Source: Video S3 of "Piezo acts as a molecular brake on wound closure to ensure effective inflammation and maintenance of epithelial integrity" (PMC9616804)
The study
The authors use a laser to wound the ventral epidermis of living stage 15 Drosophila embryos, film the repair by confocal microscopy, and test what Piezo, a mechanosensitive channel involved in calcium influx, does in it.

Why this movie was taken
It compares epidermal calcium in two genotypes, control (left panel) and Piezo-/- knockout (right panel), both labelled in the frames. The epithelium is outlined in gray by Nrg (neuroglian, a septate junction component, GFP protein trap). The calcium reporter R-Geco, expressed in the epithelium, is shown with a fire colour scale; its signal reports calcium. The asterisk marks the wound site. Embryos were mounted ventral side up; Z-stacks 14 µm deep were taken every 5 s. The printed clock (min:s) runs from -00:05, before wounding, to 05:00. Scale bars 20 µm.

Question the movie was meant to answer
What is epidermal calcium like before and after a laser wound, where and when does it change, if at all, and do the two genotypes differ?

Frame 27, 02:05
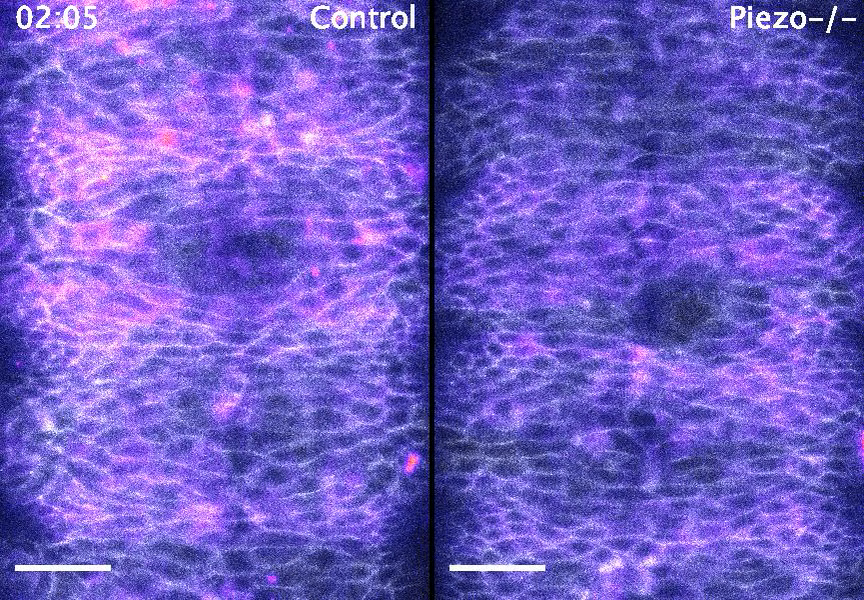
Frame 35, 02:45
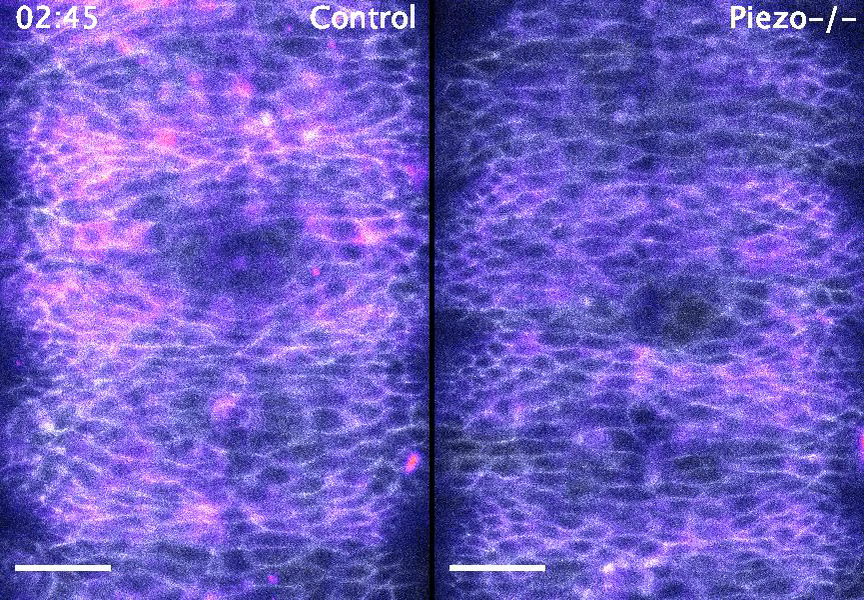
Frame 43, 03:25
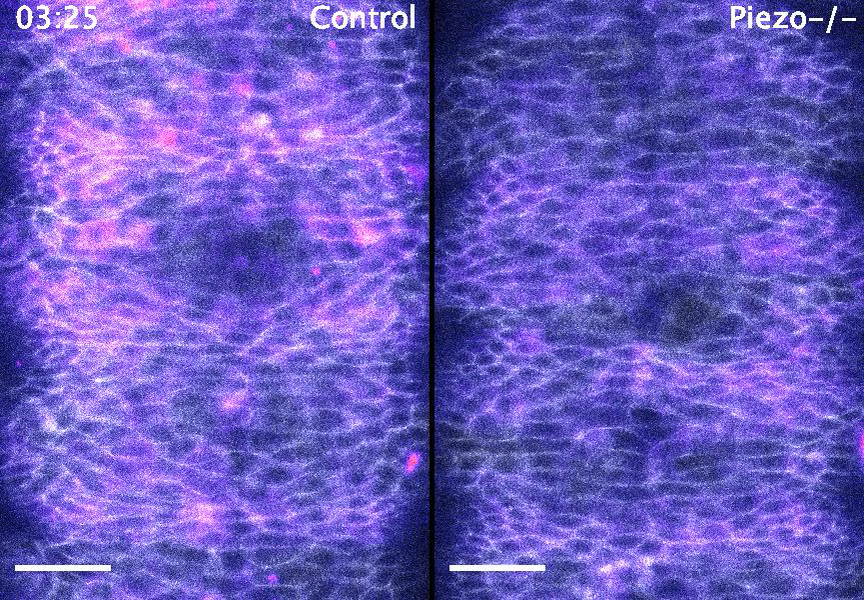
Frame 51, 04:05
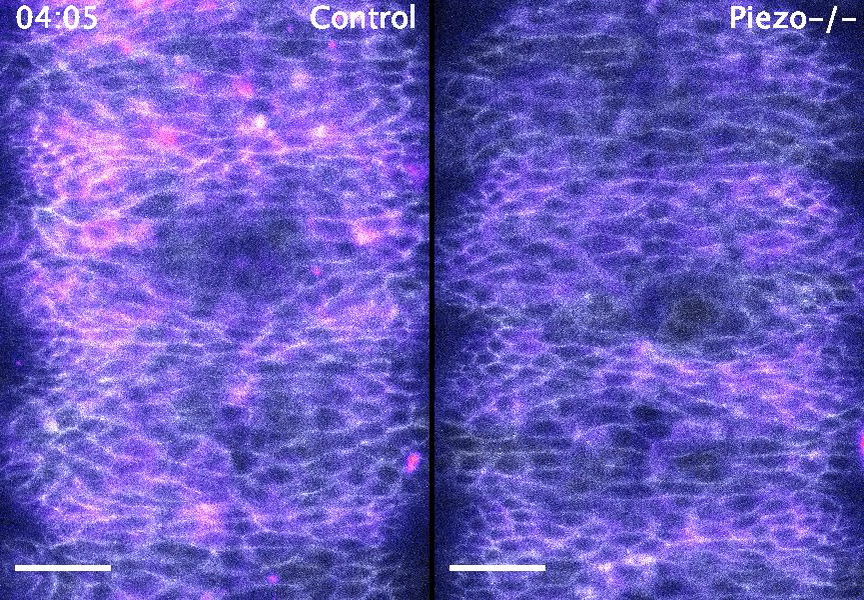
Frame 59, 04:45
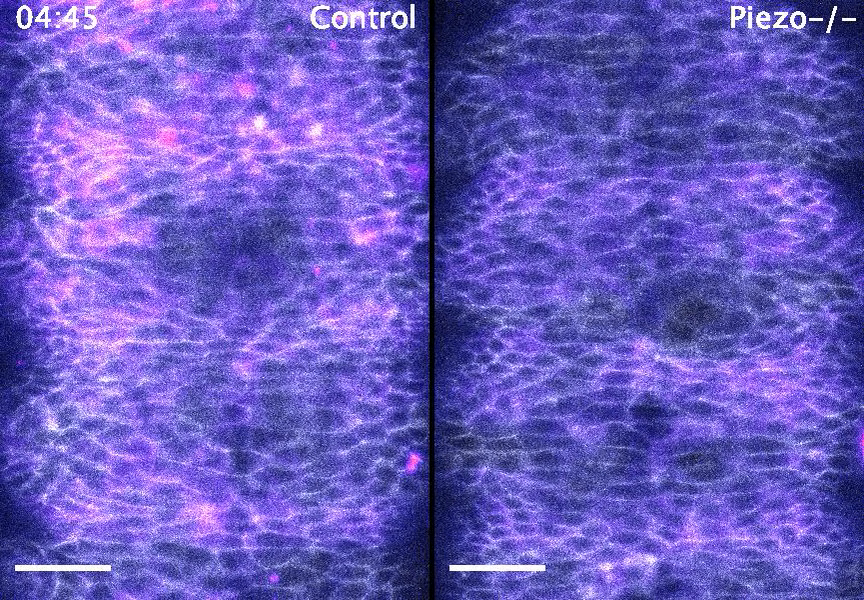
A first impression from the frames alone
Control flank cells fire a second, brief, one-sided calcium pulse about three minutes after wounding. Seen: after the main response has decayed, R-Geco in a crescent about 22 by 25 µm rises about 30%, peaks near 03:10 and is gone by 03:25, without matching Neuroglian brightening or a rise on the opposite flank. Some of its cells had brightened slowly since about 01:50. Known: cells in this epidermis can oscillate during recovery (PMC3629559). Inference: slow local entry or release reached a threshold and recruited coupled neighbours. No such pulse appears in the knockout, so a role for Piezo in late, tension-linked firing is a testable guess, but it rests on one event.

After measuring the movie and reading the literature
Second calcium pulse beside a healing embryo wound
About three minutes after a laser wound in one normal fly embryo, a group of roughly 17 neighbouring skin cells on one side of the wound briefly lit up with calcium a second time; what triggered it is not known.

Three limits come first. This is one pulse in one embryo. No movie offers an unwounded, static-reporter or coupling-blocked comparison. And the proposed trigger failed the one test I could run.

When embryonic fly skin is wounded by laser, cells around the hole flood with calcium within seconds and recover over minutes. In the control embryo this recovery is interrupted. At about 02:55 a crescent of cells on one flank brightens again, peaks at 03:10 and is back on its falling trend by 03:25. Seventeen of 365 outlined control segments take part, all on that flank, and none of 367 in the knockout. The signal rises 55% in display units, about 25% after inverting the colour table, less than the first flash. The junction marker changes by 3%, its sharpness is steady, the crescent hardly moves during the pulse, and the opposite flank keeps falling. The observation is correct.

The reader's explanation was that slowly brightening cells reached a threshold and recruited coupled neighbours. One upper patch did brighten from 01:50, and firing came later lower down the crescent, which fits spread. But only 5 of 17 pulsing segments had brightened beforehand, prior brightening did not predict early firing (Spearman -0.21, p=0.41), and three of five strict slow risers in the two panels never pulsed. So group firing with probable spread is seen; seeding, coupling and calcium source are untested or unsupported. A shared local trigger remains open.

The Piezo suggestion is weak. The knockout flank rebounds from 01:00 to 01:30, smaller and slower, with a small junction-marker change. One embryo per genotype, with different wound positions and baselines, cannot separate the genotypes.

The paper analyses only pre-wound and brightest frames. Figures 3 and S3, the graphical abstract, the text read and the supplements searched do not mention or plot later calcium.

The nearest known result is in the same epidermis: about 40% of flash-zone cells oscillate during recovery, most of these once (PMC3629559). Injured wing discs can fire a delayed second wave (PMC4980486). What remains new is narrow: a patch of adjacent cells on one flank doing so together. Afterwards that flank shortened while the silent one lengthened, yet the silent flank moved earlier and further, so no mechanical role can be claimed. Per-cell traces in many wounds, with innexin or IP3 receptor loss, would decide it.

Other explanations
(1) Focus, motion or projection artefact, about 3%. Against: Nrg up only about 3%, sharpness flat, crescent displacement about 0.2 px or less from frames 35 to 41. (2) Red signal from a deeper moving cell (macrophage, nerve, muscle), about 5%. Against: the signal covers many outlined cells with dark holes and vanishes in place; 69B-GAL4 drives the reporter. (3) Shared local trigger (stretch, leak, diffusible factor) instead of cell-to-cell spread, about 40%. For: the middle of the crescent fires within about one frame; the opposite flank starts moving towards the wound as the pulse starts. Against: that flank moves first and most but shows no calcium rise; later onset in the lower arm. (4) Spontaneous activity unrelated to the wound, about 10%. Against: PMC3629559 reports no calcium change before wounding, and no other pulse this large was found after frame 17. This movie has only one pre-wound frame, so it cannot test this itself. (5) Piezo-dependent firing, about 10%. Only for it: 17 of 365 against 0 of 367 segments, but that is one embryo each. Against: the knockout's own smaller rebound, its lower baseline and different wound position.

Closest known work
PMC3629559 (opened) is the nearest: same stage, tissue and laser wound; during resolution about 40% of flash-zone cells oscillate, about 30% once, none more than three times. Same: late repeat transients near the wound. What is left as new: that about 17 adjacent cells on one flank do so together as one patch, which the text read does not describe; its supplementary movie was not available to check. PMC4980486 (opened): injured wing discs show a local rise, then in 63% of discs (10 of 16) a separate later slow wave needing the IP3 receptor and Inx2. Differs: larval disc, struck with forceps, longer range and slower. PMC5317010 (opened): local multicellular calcium spikes in imaginal discs; differs: not around embryo wounds. PMC10918254 (opened): excitable wound-triggered waves in Xenopus epithelium; the passages read concern the first wave. PMC9076686 (opened): calcium bursts and actin in closure; no second pulse in the passages read. PMC11856899 (butterfly wing): seen in search only. Pupal notum calcium-flare papers that I recall were not found in open searches and remain leads.

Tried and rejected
Slow-riser seeding: tested per segment and not supported. Strict slow risers: 5 of 732 (4 control, 1 knockout), of which 2 pulsed; slow rise did not predict early firing. Complete absence of rebounds in the knockout: rejected at region level. Focus or motion artefact. An outward wave across the crescent: onset differs by about 1.6 s over 12 µm, below the frame interval, so not claimed. Optical flow inside the crescent was inconsistent and not used. Dark wound area by threshold drifts with fading signal and was not used. Control-panel transients at the midline and lower edge are small bright objects that mostly shift position. Video S4 Nrg gave no useful static control.

